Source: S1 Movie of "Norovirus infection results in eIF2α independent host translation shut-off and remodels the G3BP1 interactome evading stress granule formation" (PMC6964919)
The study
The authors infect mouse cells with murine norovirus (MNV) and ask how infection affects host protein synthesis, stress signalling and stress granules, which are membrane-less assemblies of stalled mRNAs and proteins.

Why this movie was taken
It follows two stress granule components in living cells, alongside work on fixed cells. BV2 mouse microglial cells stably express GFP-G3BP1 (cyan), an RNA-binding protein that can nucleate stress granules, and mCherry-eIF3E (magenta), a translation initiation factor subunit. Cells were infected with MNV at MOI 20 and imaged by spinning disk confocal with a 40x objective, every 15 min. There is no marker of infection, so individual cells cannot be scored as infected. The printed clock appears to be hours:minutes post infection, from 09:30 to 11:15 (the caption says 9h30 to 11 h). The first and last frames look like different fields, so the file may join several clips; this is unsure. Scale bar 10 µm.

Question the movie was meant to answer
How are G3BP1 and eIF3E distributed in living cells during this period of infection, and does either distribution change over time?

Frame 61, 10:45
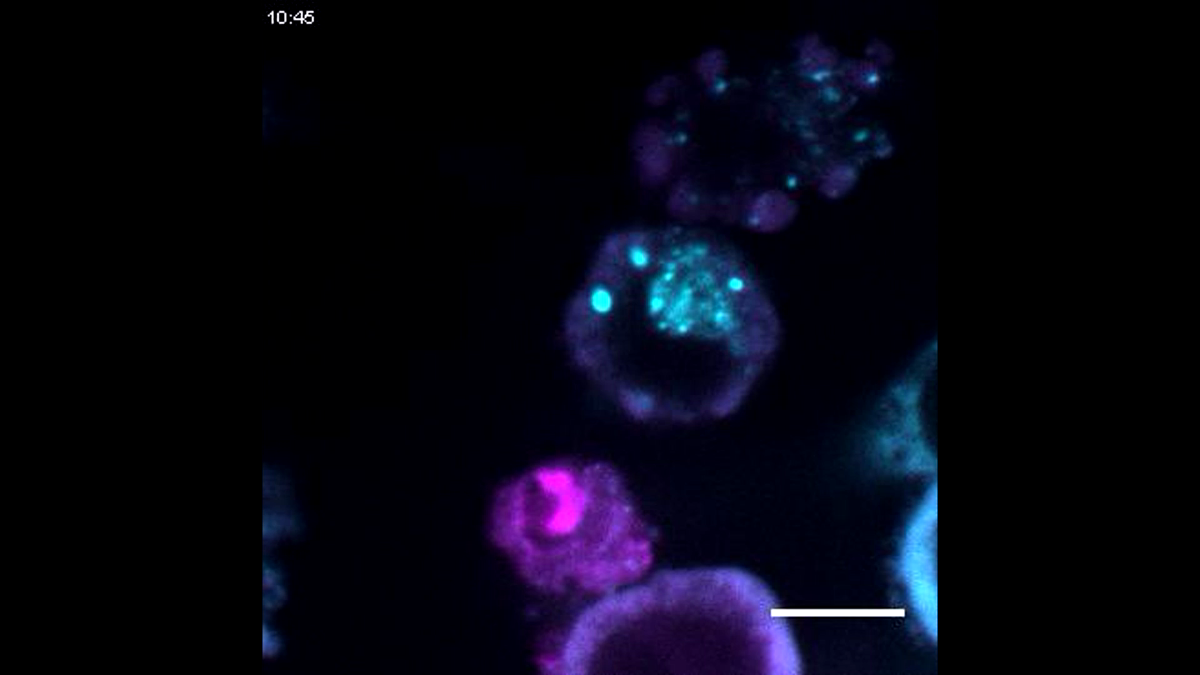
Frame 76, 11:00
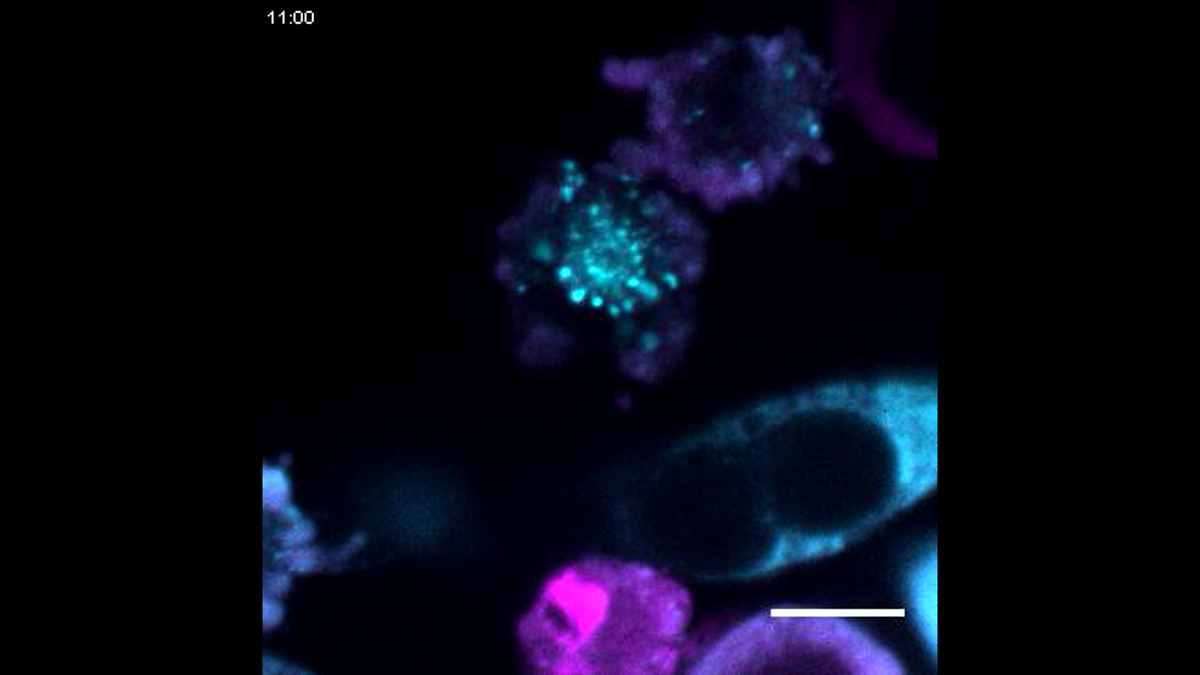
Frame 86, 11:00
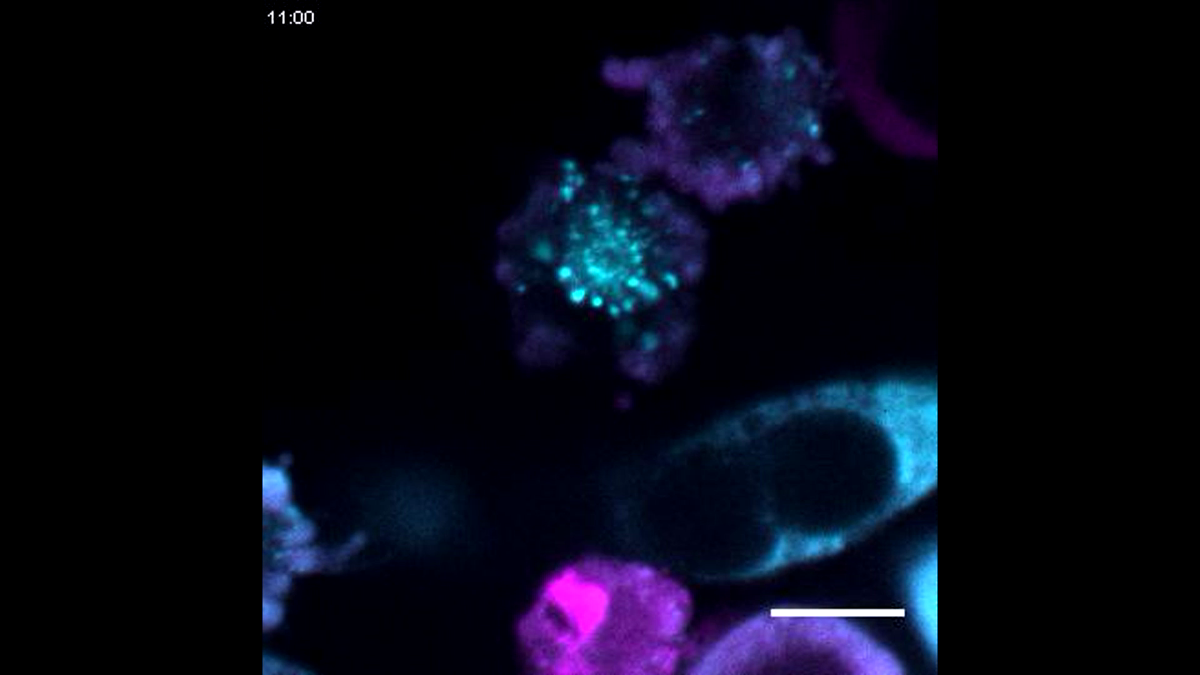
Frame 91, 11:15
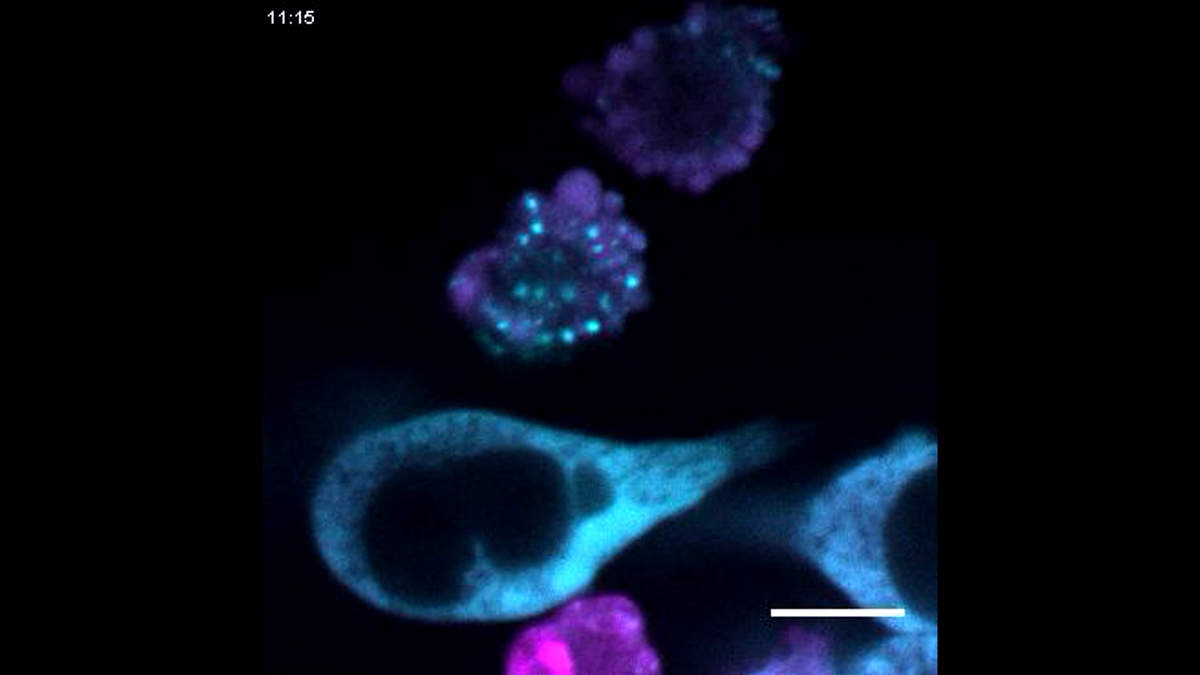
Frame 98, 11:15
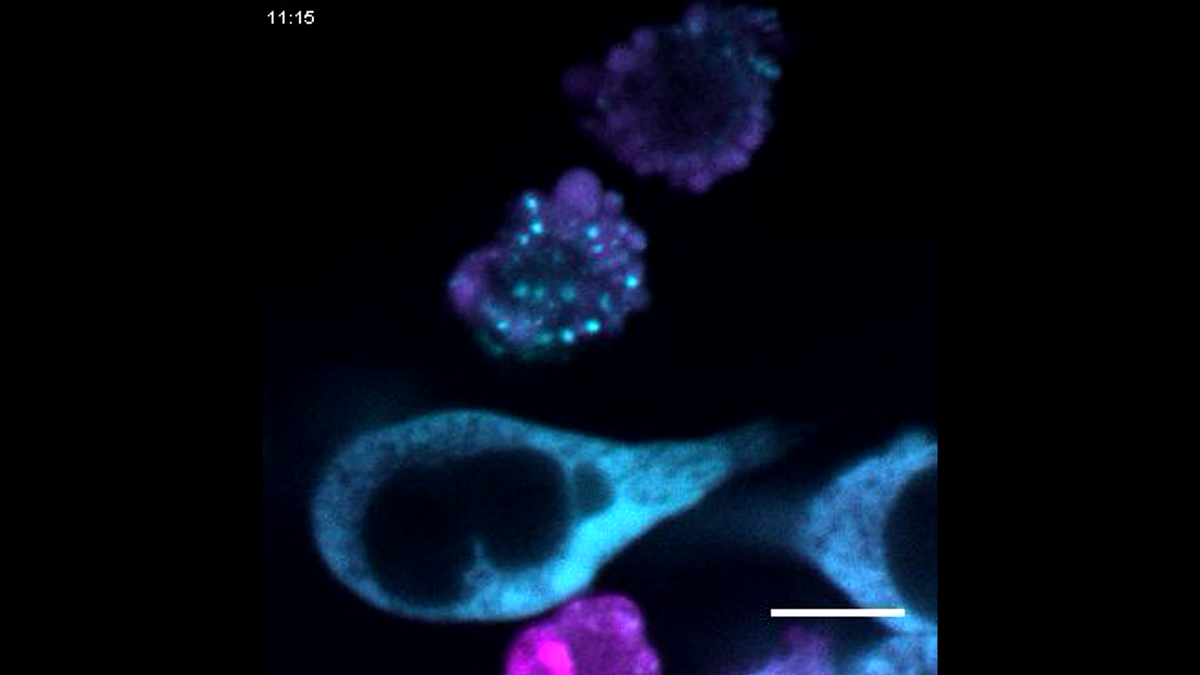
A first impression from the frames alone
The G3BP1 mass opens into a cluster of round puncta and then scatters as the cell blebs. Frames: a compact mass at 10:45 becomes a looser cluster of puncta around a fine core at 11:00, some seemingly in short radial rows, and then scattered puncta at 11:15. Inference: contraction or caspase cleavage may dismantle the scaffold or its microtubule anchor while the puncta survive. This would separate what positions G3BP1 from what keeps it condensed. Existing notes describe the breakup but not the possible radial order.

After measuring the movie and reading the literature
Clumped G3BP1 leaves view as one cell blebs
In one cell from a norovirus-infected culture, a large clump of the protein G3BP1 beside the nucleus is still whole when blebbing is clear but is missing from the single optical slice 15 minutes later, leaving scattered dots like those already seen earlier; the suggested spoke-like order of the dots is not supported.

The compact-to-scattered change is seen in one cell out of one that can be followed, over one interval and in one optical plane. The tests that would establish its cause, a z-stack, tubulin and caspase labels and a non-blebbing control, do not exist here, so the mechanism is untested.

The cell carries a compact G3BP1 mass beside its nucleus with separate puncta around it. Fixed cells in the paper show the same arrangement with viral NS3 and dsRNA, so the mass is probably a replication complex, although nothing in the movie labels virus. The 44 frames in question are three stills held on screen.

The first step is not loosening. From 10:45 to 11:00, as blebs appear, the mass keeps its area (45 to 46 µm²), its share of the cell's GFP (0.58 to 0.60) and its peak density (147 to 144). Only texture changes: more beads are resolved, 14 to 27. Radial order is not supported. Neighbouring puncta do not line up with the centre (p 0.34 to 0.82). A same-ray test that finds 95% of artificial spokes is significant only at the loosest detection setting, where most wrong centres are significant too. That is clustering.

The second step is visible. By 11:15 the mass share is 0.28, or 0.02 at a stricter threshold where it had been 0.42; at a looser threshold the bright region instead grows, because diffuse signal has risen. Scattered puncta were already present from 09:45, so those at 11:15 need not be fragments of the mass.

Why it goes cannot be settled. The cell shrinks from 217 to 160 µm² and its nuclear profile changes, so the slice passes through a different part. Condensed GFP in the slice falls by 46%. Diffuse GFP doubles, but eIF3E rises as well, and two versions of their ratio disagree on whether G3BP1 was released. Against a mere change of plane, total GFP in the slice falls only 8%, which also fits dispersal or partial dissolution. I put change of section slightly ahead, 50 to 40.

Norovirus replication clusters are known to need microtubules to stay concentrated, and infected macrophages are known to bleb and break apart at about this time. What would be new is only the timing of the loss relative to blebbing. The authors use this movie for aggregation and its 10:15 still for eIF3E exclusion; I found no discussion of break-up. A second blebbing cell has a fading G3BP1 patch but was never seen with a compact mass. Interest is low.

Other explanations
1. Real dispersal of some kind, 40%; by loss of a microtubule anchor or scaffold specifically, under 15%. For: concentrated MNV replication complexes need microtubules (PMC6356845); centrosomal microtubules disassemble early in apoptosis (PMC5948218); total in-plane GFP nearly constant. Against: no label or inhibitor, one interval, one cell.
2. Partial dissolution into the cytosol, about 15% as a contributor (overlaps with 1). For: diffuse GFP doubles, median G/R rises, total nearly constant. Against: eIF3E rises too and the summed G/R hardly moves.
3. The same puncta survive loss of the scaffold: cannot be judged; puncta cannot be tracked over 15 min and similar ones lay outside the mass from 09:45.
4. Radial order at 11:00: about 5%; fails the bond test, and the pair test is not specific to the centre.
5. Display, bleaching or splice artefact: about 5%. Position and neighbours fit one cell from 10:45 to 11:15, and neighbours stay bright; identity is judged by eye.

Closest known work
Nearest: PMC6356845 (opened): MNV replication clusters lie near the microtubule organising centre, need intact microtubules, and disperse when GEF-H1 is expressed. Same kind of structure and dispersal; differs in fixed cells, no G3BP1, no cell death. Left as new, if real: timing of the loss relative to blebbing, in 1 cell.
PMC6964919 (opened, source): same mass and puncta, fixed and live; fate during blebbing not discussed.
PMC2753316 (opened in passages): MNV-infected RAW264.7 cells bleb, shrink and break into apoptotic-like bodies around 12 h; G3BP1 not followed in the passages read.
PMC11398682 (opened in passages): viability falls from about 9 h, blebbing, linked to NS3; no granule imaging in the passages read.
PMC6581855 (opened in passages): G3BP1 recruited to MNV replication sites; passages read describe no break-up.
PMC6739877 (opened in passages): G3BP1 in the norovirus replication complex proteome.
PMC5948218 (opened in passages): caspase-linked loss of centrosomal proteins in apoptosis; no virus.
No paper following a norovirus G3BP1 mass live through blebbing was found in a limited open-access search.

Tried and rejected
Gradual opening at 11:00: rejected, as area, share, peak and solidity do not fall. Radial rows: rejected by bonds, ridge orientation and wrong-centre controls, although the loosest same-ray test was significant at first. eIF3E as a reference for release of G3BP1: inconclusive, sum and median ratios differ. Threshold 45 for the mass: opposite sign at 11:15, unusable once diffuse signal rises but reported. Bleb against central zone at 11:15 (bleb G 66, R 88; dim zone G 30, R 12): did not tell haze from residual mass; the GFP-rich centre would fit either. Second blebbing cell as a repeat: not usable.

